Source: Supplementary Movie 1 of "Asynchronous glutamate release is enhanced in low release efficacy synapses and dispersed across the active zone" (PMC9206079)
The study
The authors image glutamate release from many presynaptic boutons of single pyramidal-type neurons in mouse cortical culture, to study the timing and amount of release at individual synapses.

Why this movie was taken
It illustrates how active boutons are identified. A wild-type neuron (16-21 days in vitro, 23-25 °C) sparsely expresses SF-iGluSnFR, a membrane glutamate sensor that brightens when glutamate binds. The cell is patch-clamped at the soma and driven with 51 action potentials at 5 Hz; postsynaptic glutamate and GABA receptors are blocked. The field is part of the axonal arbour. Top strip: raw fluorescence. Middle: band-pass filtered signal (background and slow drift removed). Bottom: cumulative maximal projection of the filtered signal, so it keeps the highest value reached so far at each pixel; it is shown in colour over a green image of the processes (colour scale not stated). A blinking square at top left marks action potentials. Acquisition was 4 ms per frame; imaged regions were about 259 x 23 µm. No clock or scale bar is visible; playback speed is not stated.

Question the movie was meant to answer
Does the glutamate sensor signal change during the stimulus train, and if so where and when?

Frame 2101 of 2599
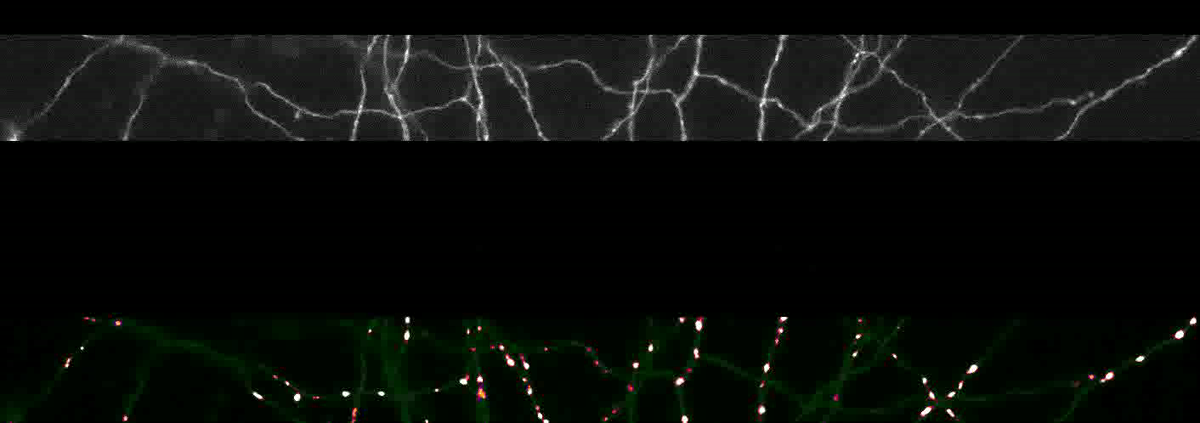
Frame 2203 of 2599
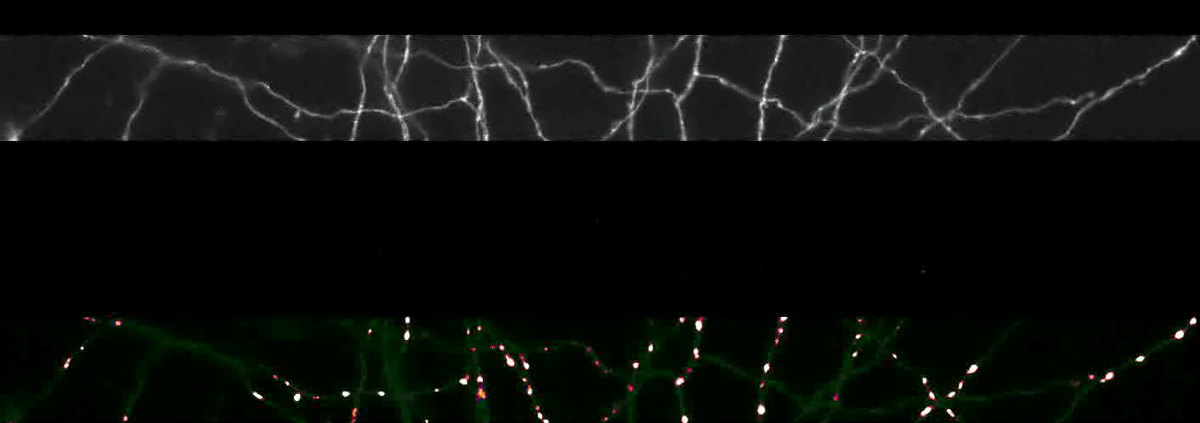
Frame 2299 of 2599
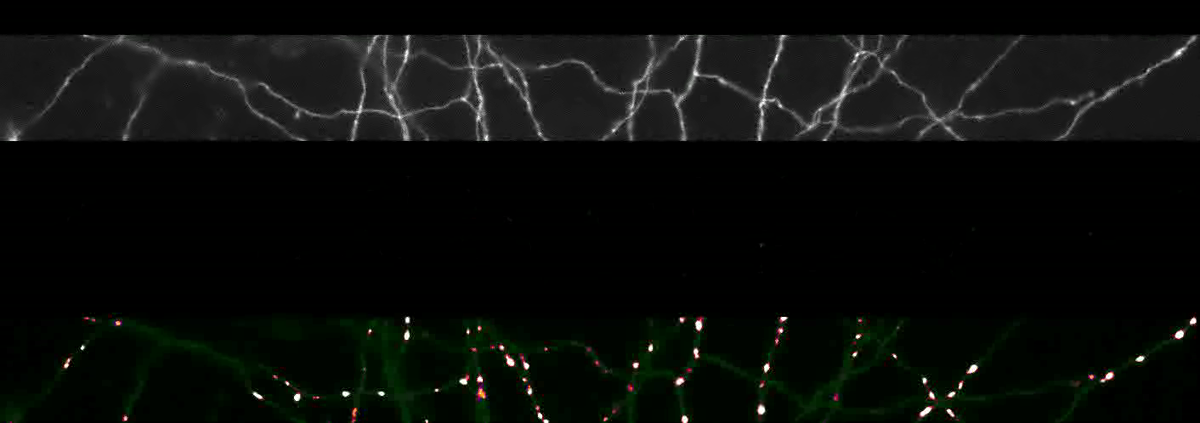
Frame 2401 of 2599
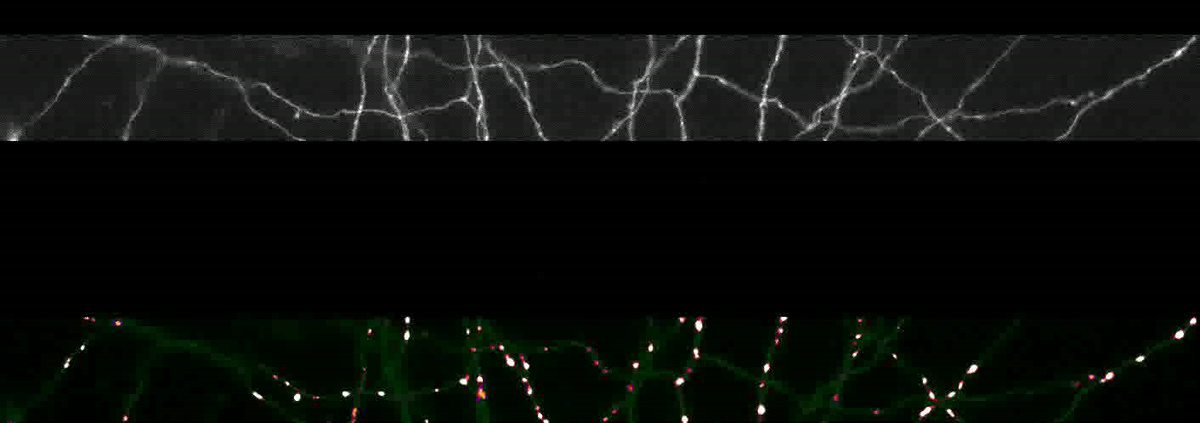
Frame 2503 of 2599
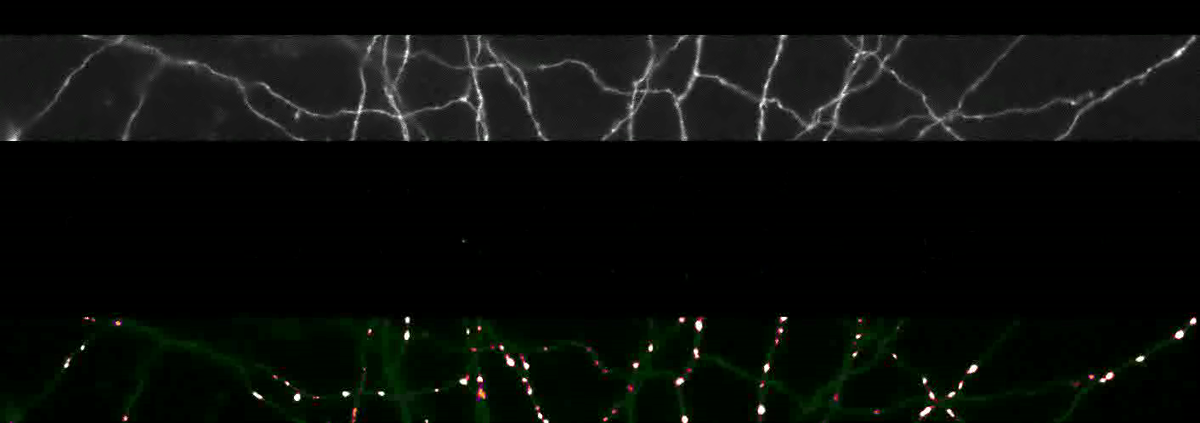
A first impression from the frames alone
One bouton gives at least three late releases within the last 1.3 s of the train. This bouton rebounds about 90 ms after a spike at 2181, shines almost alone about 100 ms after another at 2333, and brightens again about 160 ms after a third at 2496, still glowing at 2503. The notes record no comparable late event there in the first 40 spikes. Either a busy bouton shows chance spontaneous fusion, or residual calcium built up locally during the train and shifted this terminal toward asynchronous release. The second would make the synchronous-to-asynchronous balance bouton-specific and dependent on activity history.

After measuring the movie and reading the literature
Late glutamate release clusters at one bouton
One of 71 release sites really did release glutamate late, about 0.1 to 0.16 s after the spike, on three (probably four) of the last eight spikes of one train, but the evidence does not show that this site changed its behaviour, and the source paper already plots delayed release rising through the train.

Seen: one bouton of 71 sites, in one train of one cell. After spikes 44, 47 and 50 it releases again about 92, 98 and 165 ms after the spike, and a weaker fourth late event follows spike 48. These rises sit at the same spot as its prompt releases, with neighbours dark. The measurement reproduces the published spike list of another bouton in this recording. Two cautions: only two of the four events stand above noise in the compressed raw strip, and the bouton was not free of late release earlier. A clear smaller event follows spike 29 and faint ones follow spikes 5, 24 and 37.

Untested: why. Deciding whether this terminal changed needs repeated trains, and the mechanism needs calcium imaging or EGTA-AM. None is possible with this movie.

What can be tested gives no firm support for a bouton-specific switch. Late events occur at 28 of 71 sites and become commoner through the train (7, 6, 15, 12, 16 per ten spikes; p 0.023) without a matching rise in prompt events. Allowing for that trend and for searching all sites, a cluster this tight arises with probability 0.09 to 0.75. The sites with three or more late events do not differ overall in when these fall (p 0.15 to 0.77), though few sites make the test weak. The ratio of late to prompt events, 4 to 25, resembles 14 similarly active boutons, 30 to 323 (p 0.31).

Some measurements point the other way. Uncorrected, this bouton's late events are concentrated in the last eight spikes (p 0.002 to 0.052); its mean event time is unusually late at two of six thresholds (p 0.042 and 0.032); its late-to-prompt ratio is high at the lowest threshold (p 0.01); and without it the cell-wide trend is marginal (p 0.05 to 0.18). I therefore give the switch about 0.15, and ordinary asynchronous release plus chance about 0.82. Spontaneous fusion is too rare at the paper's rate to explain the cluster.

The paper already covers this kind of event. Fig 2b plots asynchronous release per spike, rising across the train in the mean of 16 wild-type cells. Supplementary Fig. 5 shows boutons of this same recording, three of five of which have delayed events only after about spike 31. The authors attribute build-up to residual calcium. Only this unlabelled bouton's own record is left as new.

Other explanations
1. A bouton-specific, activity-history shift to asynchronous release. Probability about 0.15. For: the uncorrected and extreme-site results above. Against: corrected cluster scan and between-site test not significant at any threshold; smaller late events earlier; single train.
2. Chance spontaneous fusion for the whole cluster. Probability about 0.01. Against: source rate 0.016 Hz per responding bouton, measured in 4 other experiments, not this bouton; Poisson chance of 3 or more in eight late windows about 1e-6. A single event could be spontaneous.
3. Movie artefact. Probability about 0.02. Against: discrete rise and decay at a fixed spot, neighbours dark; the measurement reproduces the published spike list of Supp Fig 5 Bouton 6, including its last asynchronous event. For: only 2 of 4 events are above raw-strip noise, and clipping hides small earlier events, sharpening the apparent cluster. The detector also saw only 1 of Bouton 6's 3 published asynchronous events as late, and at 0.8 counts, so late counts are incomplete.

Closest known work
Nearest: PMC9206079 (source, opened). Same recording; Fig 2b gives the cell-averaged rise and Supp Fig 5 shows single boutons with asynchronous events only late in the train. Left as new: only that one further, unlabelled bouton shows the same pattern.
PMC10972563 (opened, passages): iGluSnFR and patch clamp, 50 stimuli at 10-20 Hz; asynchronous release in trains depends on residual calcium, Doc2alpha and syt7. Differs: higher frequency; fields of view, not single-bouton late timing.
PMC8452306 (opened, passages): single-bouton iGluSnFR, SYT7 knockout, trains. Differs: genotype comparison.
PMC10174687 (opened, opening sections): single-bouton asynchronous events at 1 Hz. Differs: spatial question.
PMC7685170 (opened, passages): mossy-fibre asynchronous release after trains. Differs: electrophysiology, giant synapse.

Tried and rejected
- X-shaped junction boutons (x=924-973) as the site: they do not match the stated frames.
- Raw-strip deconvolution as main detector: misses the spike 44 and 47 events and flags spikes 29, 48 and 50 as late here.
- One cutoff only: rejected, because significance changes with cutoffs of 3-20 counts and 12 or 16 frames; all are reported.
- Comparing the asynchronous fraction with the paper's 25%: rejected, because events 10 to about 30 ms after a spike cannot be called late at one frame in five.

